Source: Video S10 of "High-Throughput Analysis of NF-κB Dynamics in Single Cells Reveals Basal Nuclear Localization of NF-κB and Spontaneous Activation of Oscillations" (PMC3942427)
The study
The authors built an automated time-lapse method to measure how the transcription factor NF-κB is distributed between nucleus and cytoplasm in single living cells, and applied it to mouse embryonic fibroblasts given different constant doses of TNF-α.

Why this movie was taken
It is a single-cell example at 1 ng/ml TNF-α, added at the second time point. Cells are GFP-p65 knock-in fibroblasts; green is GFP-p65 (an NF-κB subunit) at physiological, dim levels. Confocal, 20× objective, open pinhole, so one slice of about 10.7 µm spans the cell thickness. Nuclei were stained with Hoechst for segmentation, but that channel is not shown. Top left: close-up, apparently centred on the tracked cell; top right: wider field around it; image axes appear to be pixels, no scale bar. Bottom: NT(t), the nuclear-to-total GFP-p65 ratio (0 to 1) against time in hours. The number above each image is the frame number (000 to 060), 6 min apart, 0 to 6 h.

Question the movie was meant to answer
How does the distribution of GFP-p65 between nucleus and cytoplasm in one cell change over time after this dose of TNF-α, if at all?

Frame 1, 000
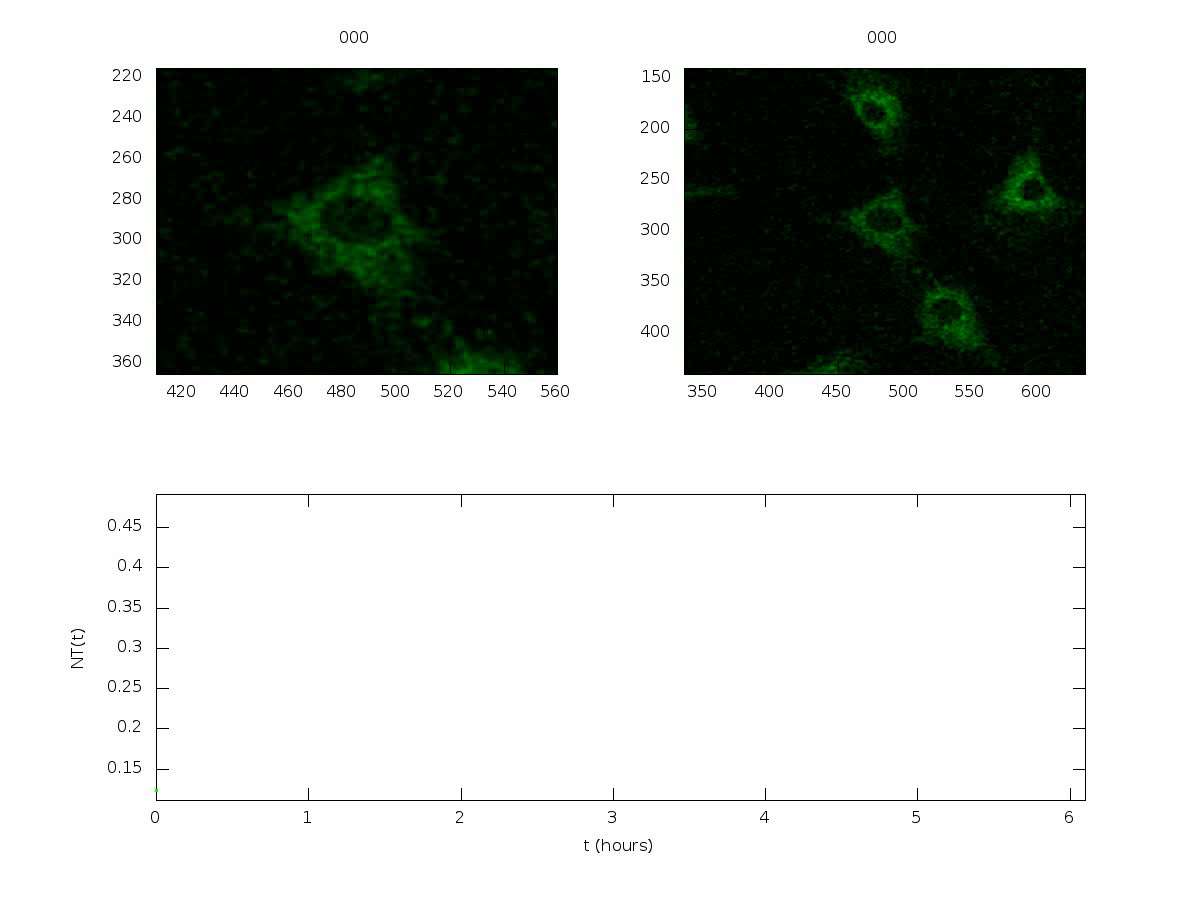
These fibroblasts are at rest, holding nearly all their NF-κB in the cytoplasm. In the tracked cell GFP-p65 fills the cell body around a dark, oval nucleus, and the first NT value is only about 0.12. The three neighbours whose nuclei can be made out show the same dark nucleus, so this is the common unstimulated state. Because the slice spans the whole cell thickness, some of that small nuclear fraction may be cytoplasmic p65 lying above or below the nucleus.

From other work, p65 (usually paired with p50) shuttles continually, but IκB proteins mask its nuclear localisation signal and promote its export, so the balance lies outside the nucleus. TNF-α binding to TNFR1 activates the IKK kinase, which marks IκBα for proteasomal destruction; freed p65 then enters the nucleus and switches on inflammatory genes. Among its targets are IκBα and A20. New IκBα pulls p65 back out, while A20 damps IKK, giving a delayed negative feedback that can produce pulses or oscillations.

TNF-α arrives at the next time point and stays. The experiment asks whether this cell moves p65 into its nucleus, how fast, and whether the feedback then yields one pulse, repeated pulses or a sustained level. GFP-p65 reports location only, not IκB or transcription.

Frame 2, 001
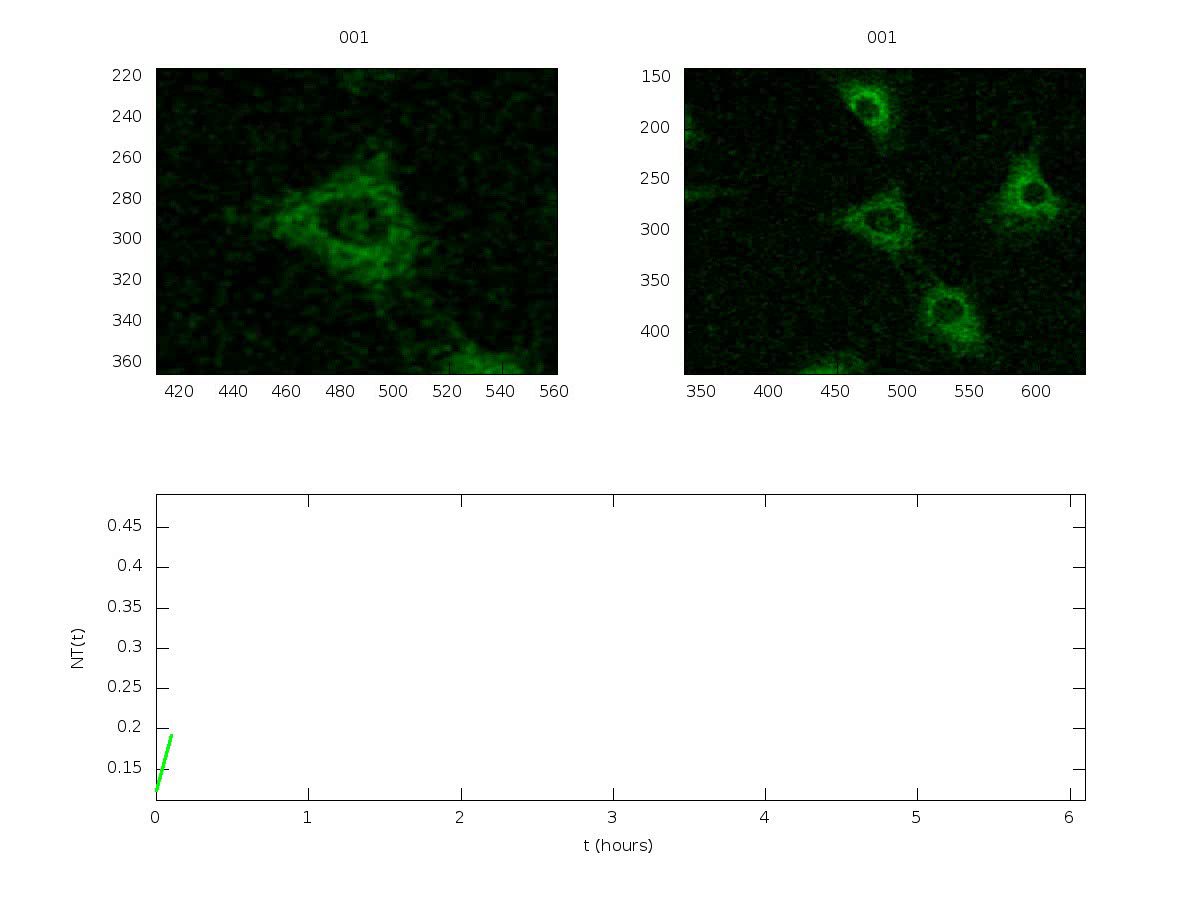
The four fibroblasts still hold their p65 in the cytoplasm, and no clear entry has begun. GFP-p65 keeps its ring around a dark nucleus in the tracked cell, with only a slightly stronger signal near the nuclear centre, and its three neighbours look equally unchanged. The plotted nuclear fraction has nevertheless risen from about 0.12 to 0.19, more than the image shows.

This rise is hard to credit to TNF-α, which is added at about this time point. From other work, IKK activation and IκBα destruction usually take several minutes before much p65 is freed. The curve probably averages neighbouring time points: in the study's other TNF-α examples (Videos S7 to S9) it also climbs at this point, even in cells whose nuclei are still plainly dark. A first trickle of import is possible if the cytokine went in just before this image. The brighter cells do not mean more p65, because the empty background has brightened too. Loss of the dark nucleus itself would show that IκB restraint is failing.

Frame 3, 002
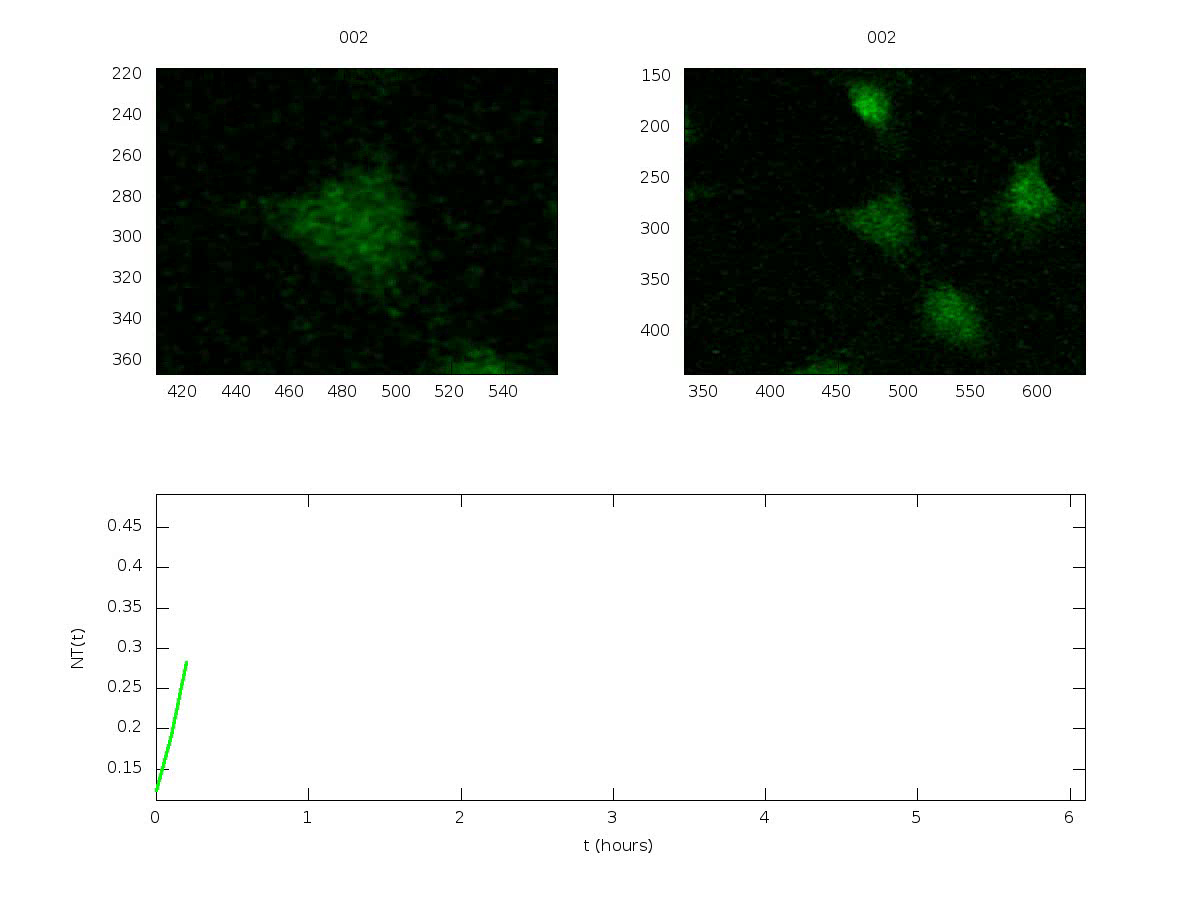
NF-κB is now entering the nuclei of all four fibroblasts, as expected if TNF-α has broken IκB's hold. In the tracked cell GFP-p65 has filled the formerly dark nucleus until it matches the surrounding cytoplasm, whereas six minutes earlier it was less than half as bright. NT has climbed from about 0.19 to 0.29. The three neighbours lost their dark nuclei in the same six minutes, and the uppermost is now clearly brightest where its nucleus lay. Such synchrony points to the shared cytokine; a focus shift could soften nuclear outlines, but would not make a nucleus brighter than its surroundings.

Underneath, IKK has probably triggered IκBα destruction, exposing p65's nuclear localisation signal so that import outpaces export. The speed fits relocation of existing p65 rather than new synthesis. By the plotted ratio roughly 70% of this cell's p65 is still outside the nucleus: equal brightness means similar density, and the cytoplasm is larger. The image changes abruptly where the curve rises smoothly, so most of the entry probably falls in this interval, and the earlier rise in NT was largely the curve's averaging.

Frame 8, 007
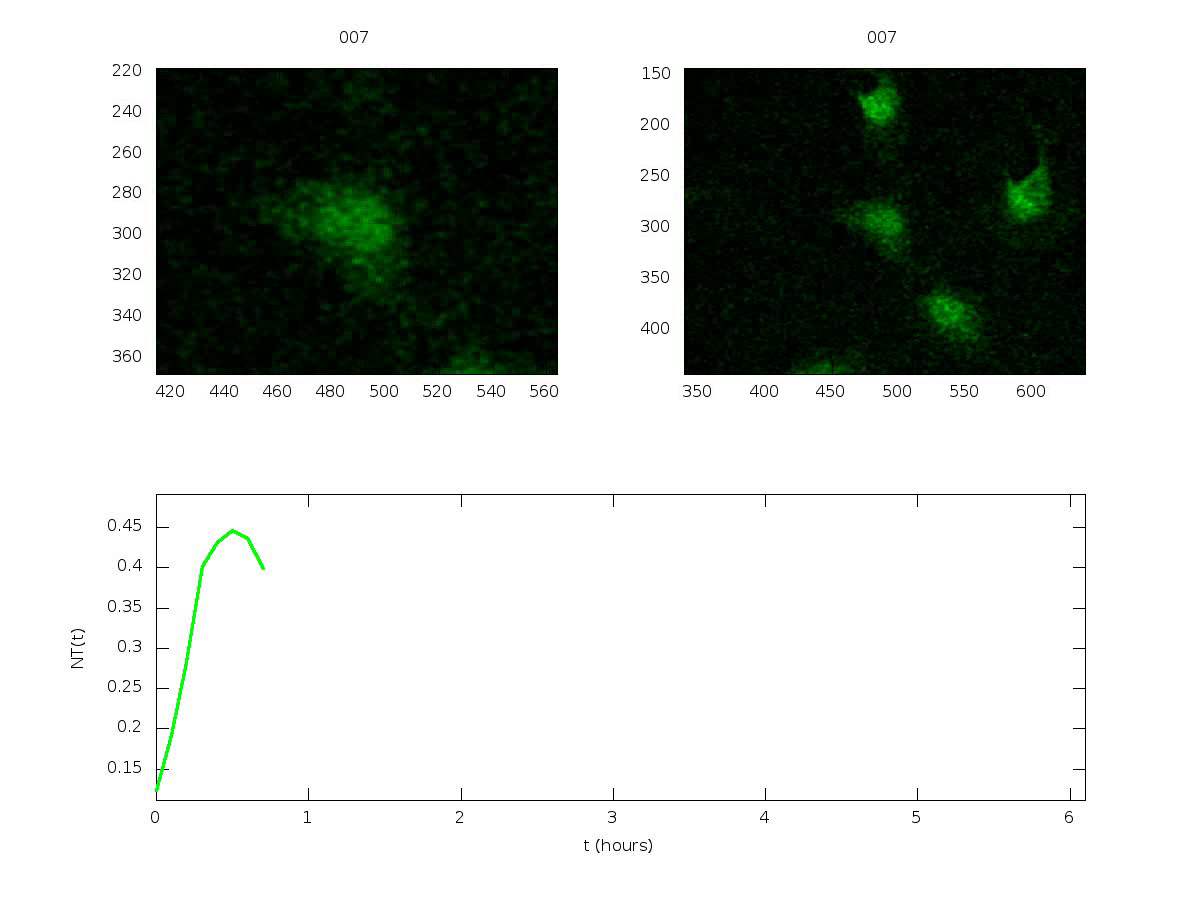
The tracked fibroblast has passed the crest of its first NF-κB response, and import no longer outruns export. NT rose fastest at first, from 0.28 to 0.40 in six minutes, then slowed to a peak of about 0.445 at 0.5 h, roughly 24 minutes after TNF-α. It has since slipped to about 0.40. GFP-p65 concentrated over the nucleus near the peak and now grades more evenly into the cytoplasm. The upper and lower neighbours also brightened centrally and then lost some of that contrast, so the timing looks broadly shared. This sustained course makes a focus artefact an unlikely explanation for the earlier entry.

The slowing probably reflects exhaustion of readily freed p65 and balancing export. The downturn fits the time needed to make new IκBα, which would enter the nucleus and carry p65 out; fading IKK activity could help by sparing that IκBα. Two falling points show only a beginning, and over half of p65 stayed outside the nucleus even at the peak.

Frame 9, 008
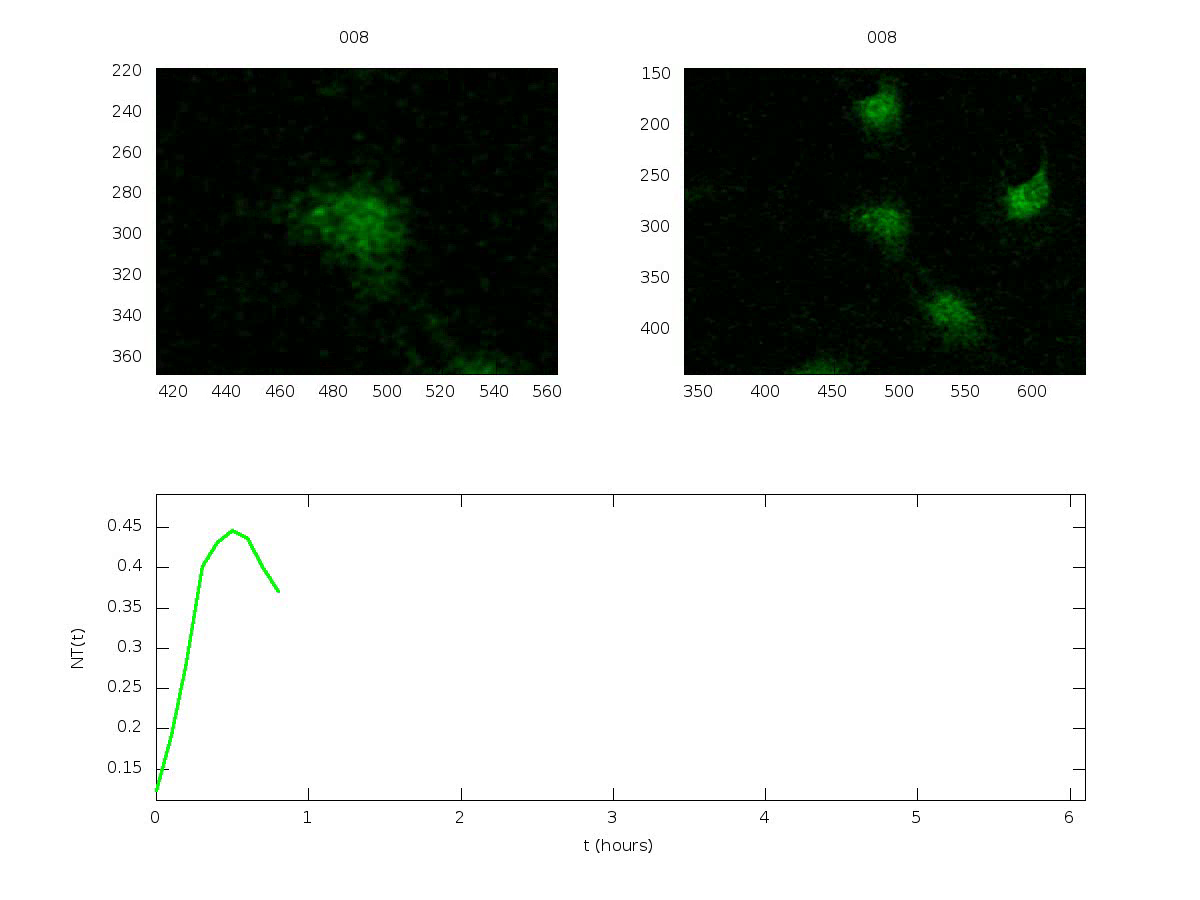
The tracked fibroblast keeps drawing NF-κB out of its nucleus, making this a third straight fall and a real decline rather than scatter at the crest. NT drops from about 0.40 to 0.37, so roughly a quarter of the rise has been lost 42 minutes after TNF-α. Export wins only narrowly: the loss is about 0.03 in six minutes, against about 0.11 during the fastest entry. GFP-p65 still runs through the nuclear region without a dark nucleus reappearing. The neighbours have not regained dark nuclei either, and the lower one stays brightest centrally, so their exit is not clear from this image.

The slower exit probably reflects its mechanism. Entry needed only destruction of existing IκBα, whereas efficient removal waits for IκBα to be transcribed, translated and imported. In GFP-p65 fibroblasts p65 can also leave the nucleus without IκB, and IκBα makes that export faster (PMC2747007), so part of this early loss may not need new inhibitor. Because TNF-α is still present, continuing IKK activity could destroy some new IκBα and slow recapture. A fall in free p65 import alone could give the same curve.

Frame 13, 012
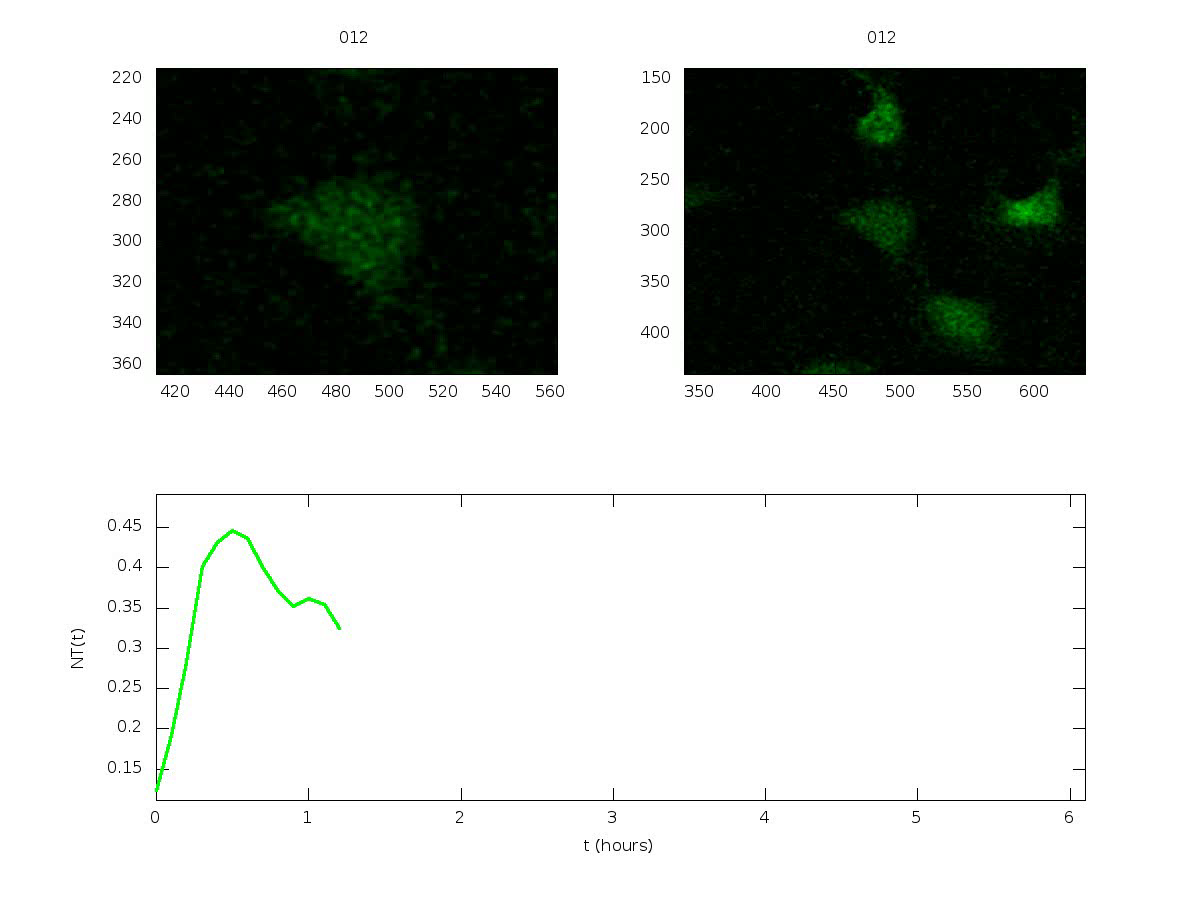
The tracked fibroblast is still emptying NF-κB from its nucleus, but haltingly. NT fell to about 0.35, held near 0.35–0.36 for roughly 12 minutes, then dropped to about 0.32, so a little over a third of the rise has been lost 66 minutes after TNF-α. The pause's upward step was only about 0.01, too small to call a second entry. GFP-p65 has lost its central concentration and now lies almost evenly across the cell, with no dark nucleus yet: p65 is being redistributed, but the resting state has not returned.

Import and export probably came close to balance during the pause, with new IκBα removing p65 while persistent TNF-α kept IKK destroying some of that inhibitor. Segmentation noise in so dim a cell could also produce it. The upper neighbour now looks patchily dimmer inside, possibly its own p65 leaving, whereas the lower one remains fairly even. The right-hand cell has changed shape, making its nuclear share hard to judge.

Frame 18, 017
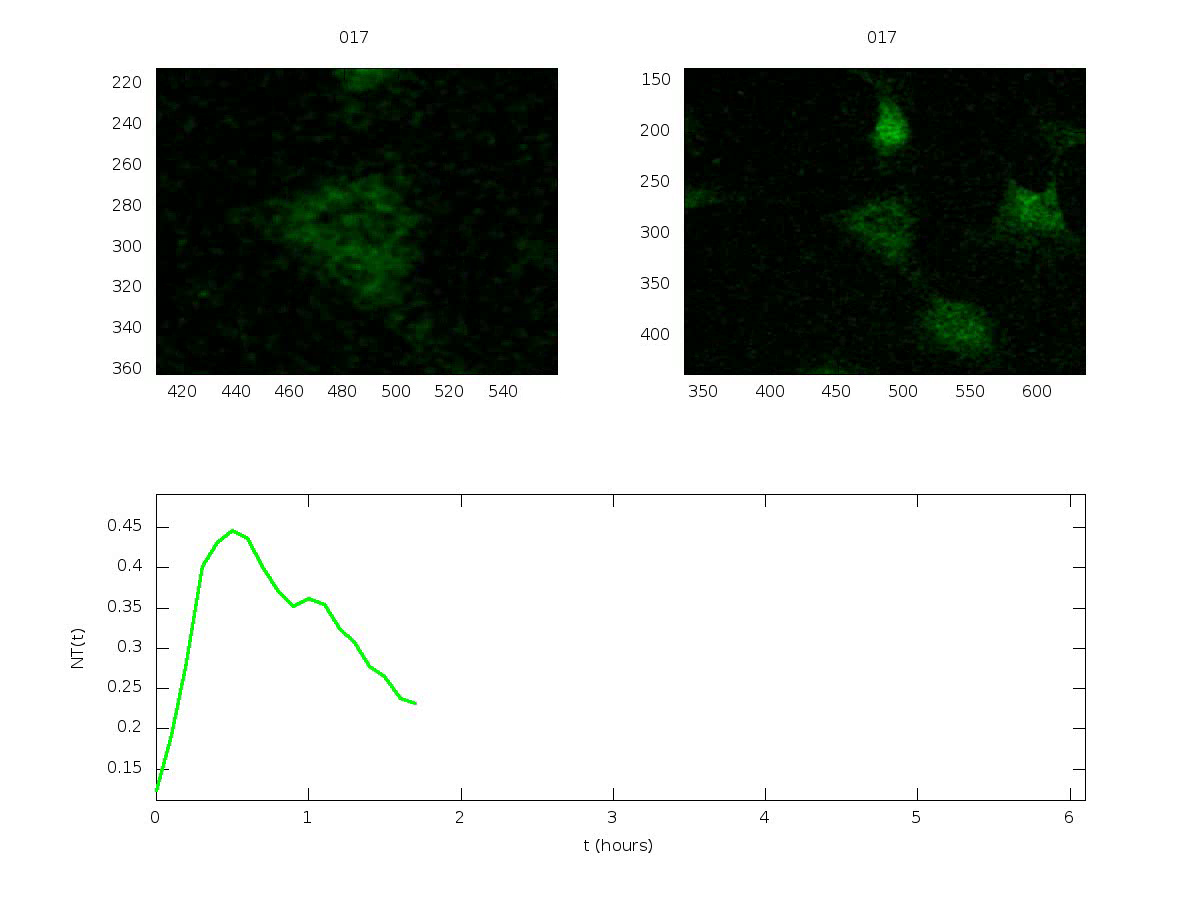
The tracked fibroblast has resumed steady removal of NF-κB from its nucleus, so the earlier pause was only an interruption in one long decline. NT fell at every step, from about 0.32 to 0.23, losing roughly two thirds of its rise by 96 minutes after TNF-α. GFP-p65 is now patchily dimmer in the cell's interior than toward its edges, consistent with the nucleus becoming darker than the cytoplasm again, though its outline is still indistinct.

Export of p65 by newly made IκBα probably now outweighs import, and A20 may be helping by restraining IKK so that more of this inhibitor survives. The last drop was under 0.01, but one small step cannot show that the cell is settling above its resting 0.12.

The neighbours do not clearly match this exit. The lower one remains fairly even, and the right-hand one has spread. The upper cell, patchily dim inside half an hour ago, has narrowed and become brightest at its centre again. That could be a second NF-κB entry, which the tracked cell does not share, or simply a thicker, contracted cell body. No nuclear outline is visible there to decide.

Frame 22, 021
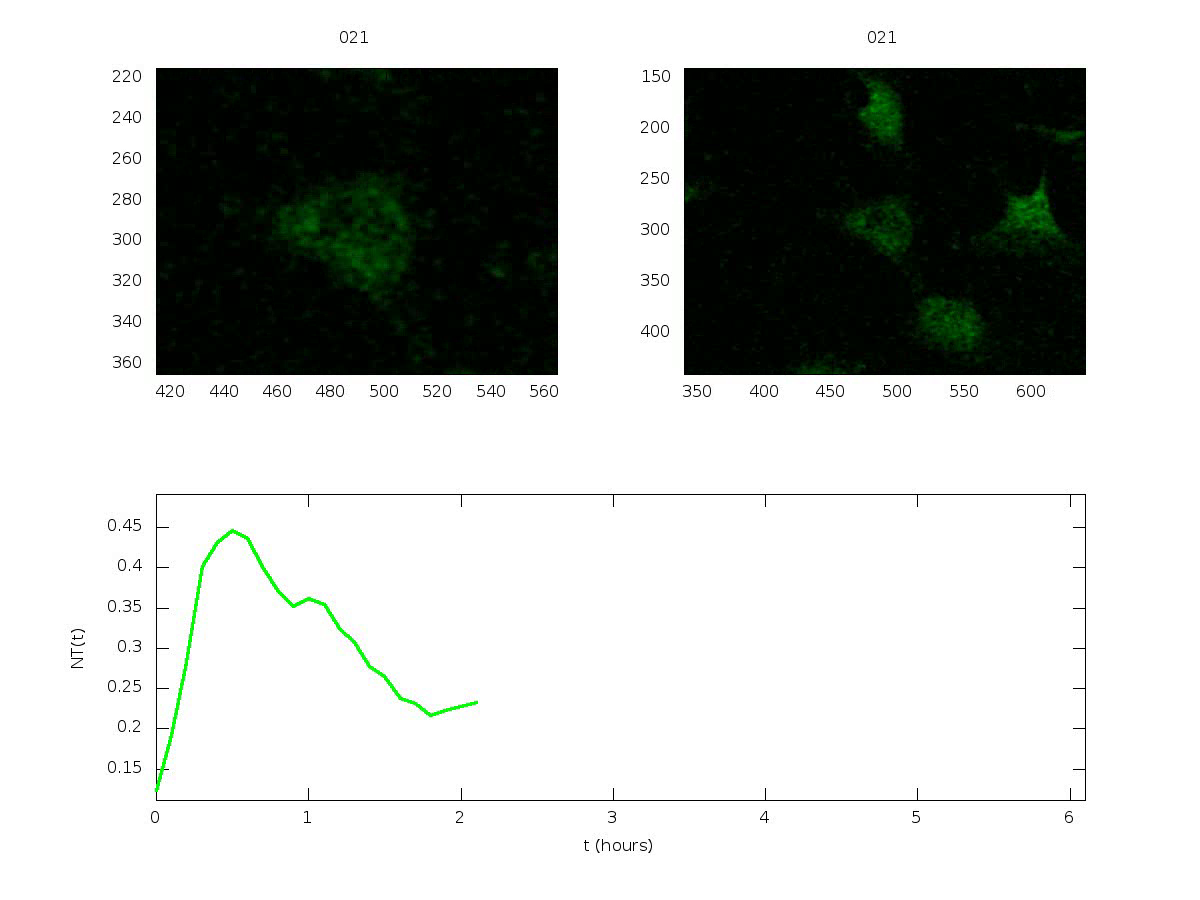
The tracked fibroblast has stopped emptying NF-κB from its nucleus, and import and export are now nearly balanced. NT reached a low of about 0.216 some 102 minutes after TNF-α, then edged up in three small steps to about 0.23. Roughly 30% of the original rise remained at the low, so the cell has not returned to its resting 0.12. GFP-p65 fits this partial recovery: it is dimmer over the nuclear region than in the surrounding cytoplasm, but not as sharply excluded as at the start.

Persistent TNF-α probably keeps some IKK active, destroying part of the newly made IκBα so that a little p65 continually escapes capture. The upward drift totals only about 0.015, similar to the earlier pause, so it could be a second entry beginning, a plateau or segmentation noise.

The lower neighbour still shows no dark nucleus, while the upper and right-hand cells keep changing shape, so a shared turning point cannot be judged.

